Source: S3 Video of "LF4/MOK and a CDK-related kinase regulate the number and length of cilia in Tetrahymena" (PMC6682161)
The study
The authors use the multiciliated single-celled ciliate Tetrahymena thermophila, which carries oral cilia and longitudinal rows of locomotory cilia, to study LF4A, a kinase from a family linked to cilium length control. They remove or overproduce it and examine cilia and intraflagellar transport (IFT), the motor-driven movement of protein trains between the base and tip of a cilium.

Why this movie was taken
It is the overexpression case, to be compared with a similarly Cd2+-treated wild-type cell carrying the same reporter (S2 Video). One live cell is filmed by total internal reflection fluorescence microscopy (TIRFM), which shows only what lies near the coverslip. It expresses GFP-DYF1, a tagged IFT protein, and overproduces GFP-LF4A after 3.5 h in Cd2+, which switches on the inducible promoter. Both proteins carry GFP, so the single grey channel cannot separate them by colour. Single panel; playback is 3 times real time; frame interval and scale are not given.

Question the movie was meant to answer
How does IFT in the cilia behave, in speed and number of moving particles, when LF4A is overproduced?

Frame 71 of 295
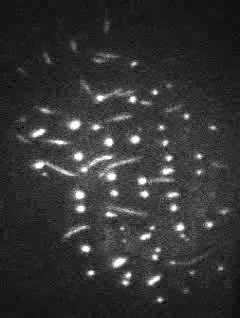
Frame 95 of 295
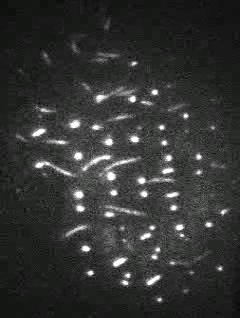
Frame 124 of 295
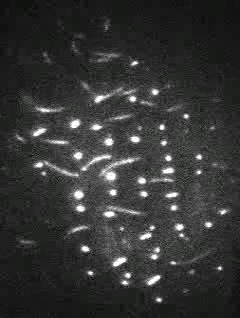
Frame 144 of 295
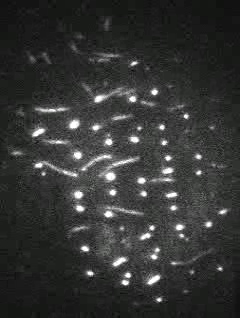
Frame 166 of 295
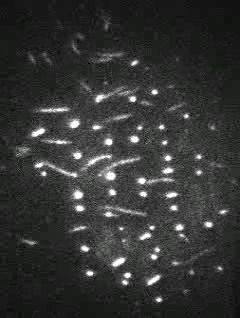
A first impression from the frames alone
One cilium draws down a finite GFP pool in four one-way runs, then falls silent. The frames show compact particles leaving the same end at about 62, 86, 101 and 150. The spot shrinks in steps, the last particle leaves no comparable spot, and nothing follows before the lower shaft lifts away. In established IFT, basal pools are refilled from the cytoplasm and by returning trains. Inference: under excess LF4A the departure step may still work while recruitment to the base, or return to it, fails. IFT entry would then stop by exhaustion rather than by blocked motors. The base is not independently marked, so the pool could also be a tip or mid-shaft accumulation.

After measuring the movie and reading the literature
A cilium's bright end spot empties in two steps
In one Tetrahymena cilium overproducing a length-control kinase, a bright protein spot at one end disappears in two sudden steps, each as a particle runs away along the cilium; whether that end is the tip or the base could not be settled, and nothing shows that the kinase caused it.

What cannot be settled comes first. There is no base marker, both proteins carry GFP, and scale and frame interval are missing. Which end of the cilium is which, and whether LF4A matters, are therefore inferences, and my checks weakened them.

What is seen, in 1 of 10 traced cilia in one cell: after the cilium settles on the glass near frame 49, four particles run from a bright lower-left spot to the other end, starting near frames 62, 86, 100 and 149. No full-size particle was resolved coming back; half-size ones would be missed. A coarser kymograph gave unexplained opposite scores near frame 59. The spot loses light with 2 of the 4 runs, about 1300 and 1560 units, of similar size to what those runs carry. Runs 1 and 3 cost it nothing measurable, though saturation could hide small early losses. The remaining shaft stays steady to frame 190, so the two losses are departures and not bleaching or lift-off. The clean silence lasts 34 frames, shorter than the 49-frame wait before run 4; after frame 195 the lower shaft fades.

Polarity remains open. Among five cilia flanked by rows, right ends fill a row gap in 5 and left ends in 2; a joint shift reproduces 5 of 5 in 3.8% of cases. That favours bases on the right, making the spot a tip. But this cilium's left end is one of the two that also fit, its left end was the steady one before frame 49, across nine cilia the left end is the more mobile in only five, and the right end lacks the bright base spot seen in fixed overproducers. I put tip at about 50%, ordinary base at 25% and failing base at 10%.

The wild-type contrast failed. End spots in S2 vary to 0.31-0.72 of their median (10 spots), so large swings do not need extra LF4A.

The source reports strongly reduced anterograde frequency on overproduction and shows IFT protein enriched at tips. Tip pools in Chlamydomonas release several trains per arrival at random times, and base pools step down when a train leaves. Either end gives an ordinary account. The proposed failure of recruitment to the base is not supported: the silence is short beside the 29 s that normal Tetrahymena base pools take to recover to maximum (timing here assumes a frame rate not given).

What is left is one cilium whose end spot emptied in two train-sized steps. A basal-body marker with DYF1 and LF4A in different colours, over many cilia and both genotypes, would decide it.

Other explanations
(a) Ordinary basal pool, stochastic departures, chance gap: 25%. For: left end steady before frame 49 and on a possible row site; silence not longer than an earlier gap. Against: it empties fully, leaving no basal GFP signal; right-end row evidence. 
(b) Basal pool failing to refill under LF4A (first reader): 10%. For: as (a), plus a shrinking source. Against: runs 1 and 3 cost it nothing; slight rise before run 4; normal base pools of GFP-DYF1 in Tetrahymena take about 29 s to reach maximum recovery, so a 34-frame silence cannot show failure; wild-type end spots fluctuate as much. 
(c) Mid-shaft or glass-contact accumulation: 10%. For: TIRF shows only what touches the glass, and neither end shows a bright base. Against: no shaft is seen beyond the spot. 
(d) Lift, bleaching or display artefact for the steps, or other: 5%. Against: stable residual shaft and reference spots; loss of similar size to cargo. Lift does explain the fade after frame 195.

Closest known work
Nearest: PMC5662288 (passages opened; Chlamydomonas): an arriving anterograde train yields on average 2.4 retrograde trains, leaving a mixed tip pool by a purely stochastic process. Same: several separate departures from one cluster. Differs: organism, no kinase excess, PhotoGate bleaching needed. 
PMC5451262 (passages opened; Chlamydomonas, and Tetrahymena GFP-Dyf-1): in Chlamydomonas base pools drop about 13-16% per departing train, transiently; in Tetrahymena the bleached base recovers to 74% in 29 s. Same: a pool step at a departure. Differs: here the two losses are larger fractions (about 30% and half, shaft included) and not refilled in view. 
PMC6682161 (source, passages opened): lower anterograde frequency. PMC4171540 (passages opened): ICK overexpression slows retrograde IFT, MOK does not alter speed. PMC8500422 (abstract only): CCRK/ICK and tip turnaround. 
Left as new: only one cilium's end spot emptying in two train-sized steps without bleaching.

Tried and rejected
Bleaching and drift; lift as cause of the steps. Speed as a direction test: no scale or interval. Runs in nine other cilia: mostly weak; C and D show slow leftward particles, E and others both directions, I probably contact changes. End mobility across cilia: 5 of 9, not informative. S2 track speeds: did not settle polarity. Withdrawn on checking: the 7-of-9 right-end comparison, and the claim that wild-type end spots persist in contrast to this one.

